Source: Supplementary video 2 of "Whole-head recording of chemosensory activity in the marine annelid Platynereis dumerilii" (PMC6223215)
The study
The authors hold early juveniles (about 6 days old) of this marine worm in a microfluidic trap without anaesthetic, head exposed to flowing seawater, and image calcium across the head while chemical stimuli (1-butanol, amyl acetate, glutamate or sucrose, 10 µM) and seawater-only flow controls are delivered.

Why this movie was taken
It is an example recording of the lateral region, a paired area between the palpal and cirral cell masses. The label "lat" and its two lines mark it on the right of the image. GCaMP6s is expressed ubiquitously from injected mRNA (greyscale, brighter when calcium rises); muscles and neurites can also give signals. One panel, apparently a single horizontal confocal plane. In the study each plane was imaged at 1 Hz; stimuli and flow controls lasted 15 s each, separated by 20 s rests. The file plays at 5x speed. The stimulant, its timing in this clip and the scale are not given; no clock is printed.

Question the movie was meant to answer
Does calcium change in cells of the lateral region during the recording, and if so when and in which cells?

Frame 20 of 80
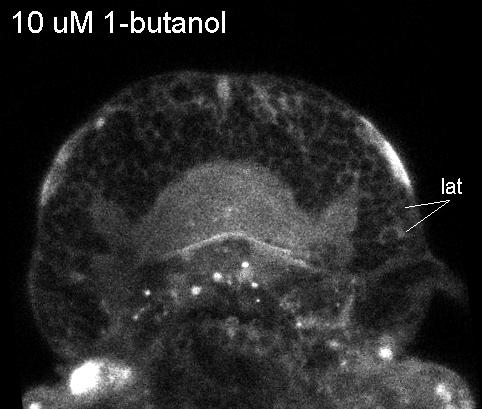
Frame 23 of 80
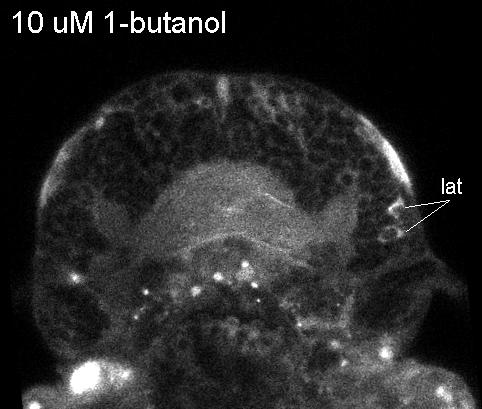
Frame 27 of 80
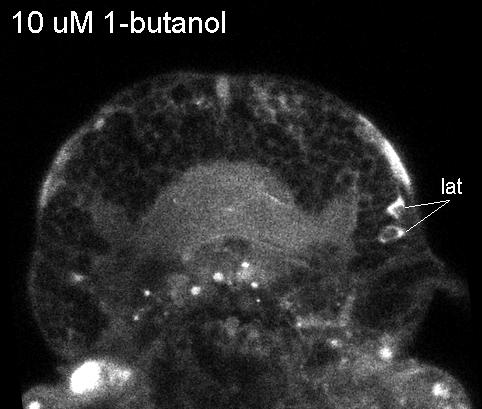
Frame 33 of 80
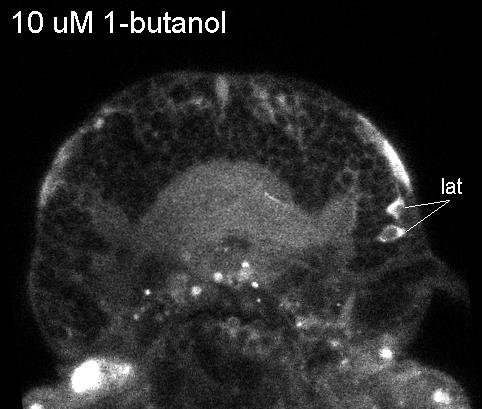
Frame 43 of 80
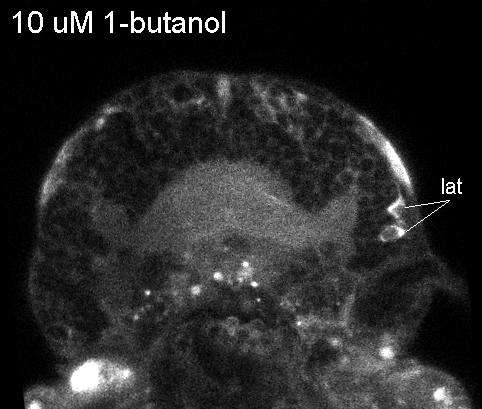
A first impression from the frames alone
A single neuropil fibre follows the lateral response and could be its axon or a downstream neurite. Frames: one thin fibre appears at frames 20-21, with the lateral cells, stays bright while they plateau, looks slightly beaded around frames 37-46, and fades as they decline. The surrounding neuropil changes little. Established: annelid sensory cells typically send axons into the neuropil. Inference: this is either an output neurite of the lateral cells or a neuron they drive. Either would give a first position for the circuit's next step. No connection is visible in this plane, and an independent butanol-sensitive cell would look the same.

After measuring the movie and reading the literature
Brain fibre pair lights up during butanol
In one recording of a young marine worm exposed once to butanol, a thin fibre in its brain brightens along with the lateral sensory cells, but a fainter mirror-image fibre and several cells near the front of the head brighten too, so nothing here shows which cell the fibre belongs to.

What decides the question could not be tested: there is one plane, one exposure, no flow control and no tracing. The tests that could be run did not identify the fibre's parent cell.

The fibre itself is real. A thin oblique line in the anterior neuropil brightens soon after the butanol label appears, holds a plateau and returns to baseline. Its rise of about 25 grey levels exceeds all 60 random neuropil lines (maximum 6.9), and parallel lines show nothing. It follows the two lateral cells, r about 0.9.

It is not alone. A fainter fibre at the mirror position follows it with r 0.86. In a survey of 53 transient spots, 17 match the fibre at r of 0.70 or more: the 2 lateral cells, 5 segments of the two fibres, 8 anterior spots at antennal positions on both sides, and 2 far-left spots. A shared envelope therefore says mainly that many elements follow one stimulus.

Several measurements go against a confident answer. The lateral cells are the best match of all (2 of 2, r 0.92), though they are also among the least noisy. The fibre's timing depends on method, half-fall 47 or 52, so I claim neither lead nor early decline. Routes from the fibre to the lateral cells and to the antennal group both show no excess over parallel nulls; that test misses curved or out-of-plane axons. The two far-left spots could be the opposite lateral region, so the mirror fibre does not exclude a lateral origin.

The paper shifts the odds modestly. It found no apparent neurite from lateral cells to the central neuropil, and describes antennal nerves projecting into it. Antennae respond to nearly every butanol exposure, and their nerves are usually bilateral. The antennal example, Fig. 2c1, has unlabelled streaks at both neuropil margins; Video 1 has briefer bilateral spots there. I favour an antennal-pathway neurite pair at 45%, inferred, with a lateral axon at 20%.

Fig. S4O, evidently this recording, already shows both fibres, unmarked; Figs 3, 4 and S2 do not plot or name them. The nearest other paper opened, the 3-day connectome, shows sensory clusters projecting to central neuropils, so such fibres are expected. What is left as new is the time course of an unmarked fibre pair in one animal. The raw repeated trials of animal #113 (Fig. 3c) could test whether it repeats.

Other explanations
1. Axon of a lateral cell (about 20%). For: highest r in the survey (0.92 for both cells); two weak far-left spots at (63,181) and (80,200), roughly mirror to the lateral cells, match too (r 0.80, 0.72), so a bilateral lateral origin for a bilateral fibre is allowed. Against: straight routes to the lower and upper cells show no excess (0.17 and 0.75; nulls -1.3 to 1.6 and -0.2 to 5.1), a weak test because a curved or out-of-plane axon would be missed; the authors found no apparent neurite connection to the central neuropil.
2. Neuron driven by the lateral cells (about 10%). For: same envelope. Against: no consistent lag behind both cells in either measurement.
3. Mushroom-body, palp or other stimulus-driven neurite (about 23%). For: MB ventral cells respond to butanol; 3-day EM map has antennal and palp input to MB. Against: no such soma identified in this plane.
4. Artefact (about 2%). Against: the null tests of checks and a static neuropil.

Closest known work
PMC6223215 (opened; nearest): same recording; both fibres are visible in Fig. S4O but not named, plotted or discussed. What is left as new is only the measurement that this unmarked fibre pair follows the butanol response. PMC12387772 (opened, passages): EM connectome of the 3-day larva; head sensory clusters project to distinct central neuropils and antennal and palp neurons feed mushroom bodies; structural, younger, antennae mostly immature. PMC2874545 (opened, passages): annelid brain anatomy, no activity. PMC10794354 (opened, passages): antennal nerves joining the brain in another annelid, anatomy only. Five searches gave no other calcium recording of annelid neuropil fibres during chemical stimulation.

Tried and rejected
Timing as a way to assign a parent: rejected, because the fibre's half-fall moves from 47 to 52 with mask and background method. Straight-route path test to lateral and antennal groups: no excess for either. Plateau fluctuations: too noisy. My earlier argument that a mirror fibre counts against the lateral cells because they are active on one side only: weakened by the two far-left matching spots. First neuropil registration was pulled by the posterior band (-0.77 px) and redone on the dome. Left spot at (75,277) is a brief separate event, r 0.33.

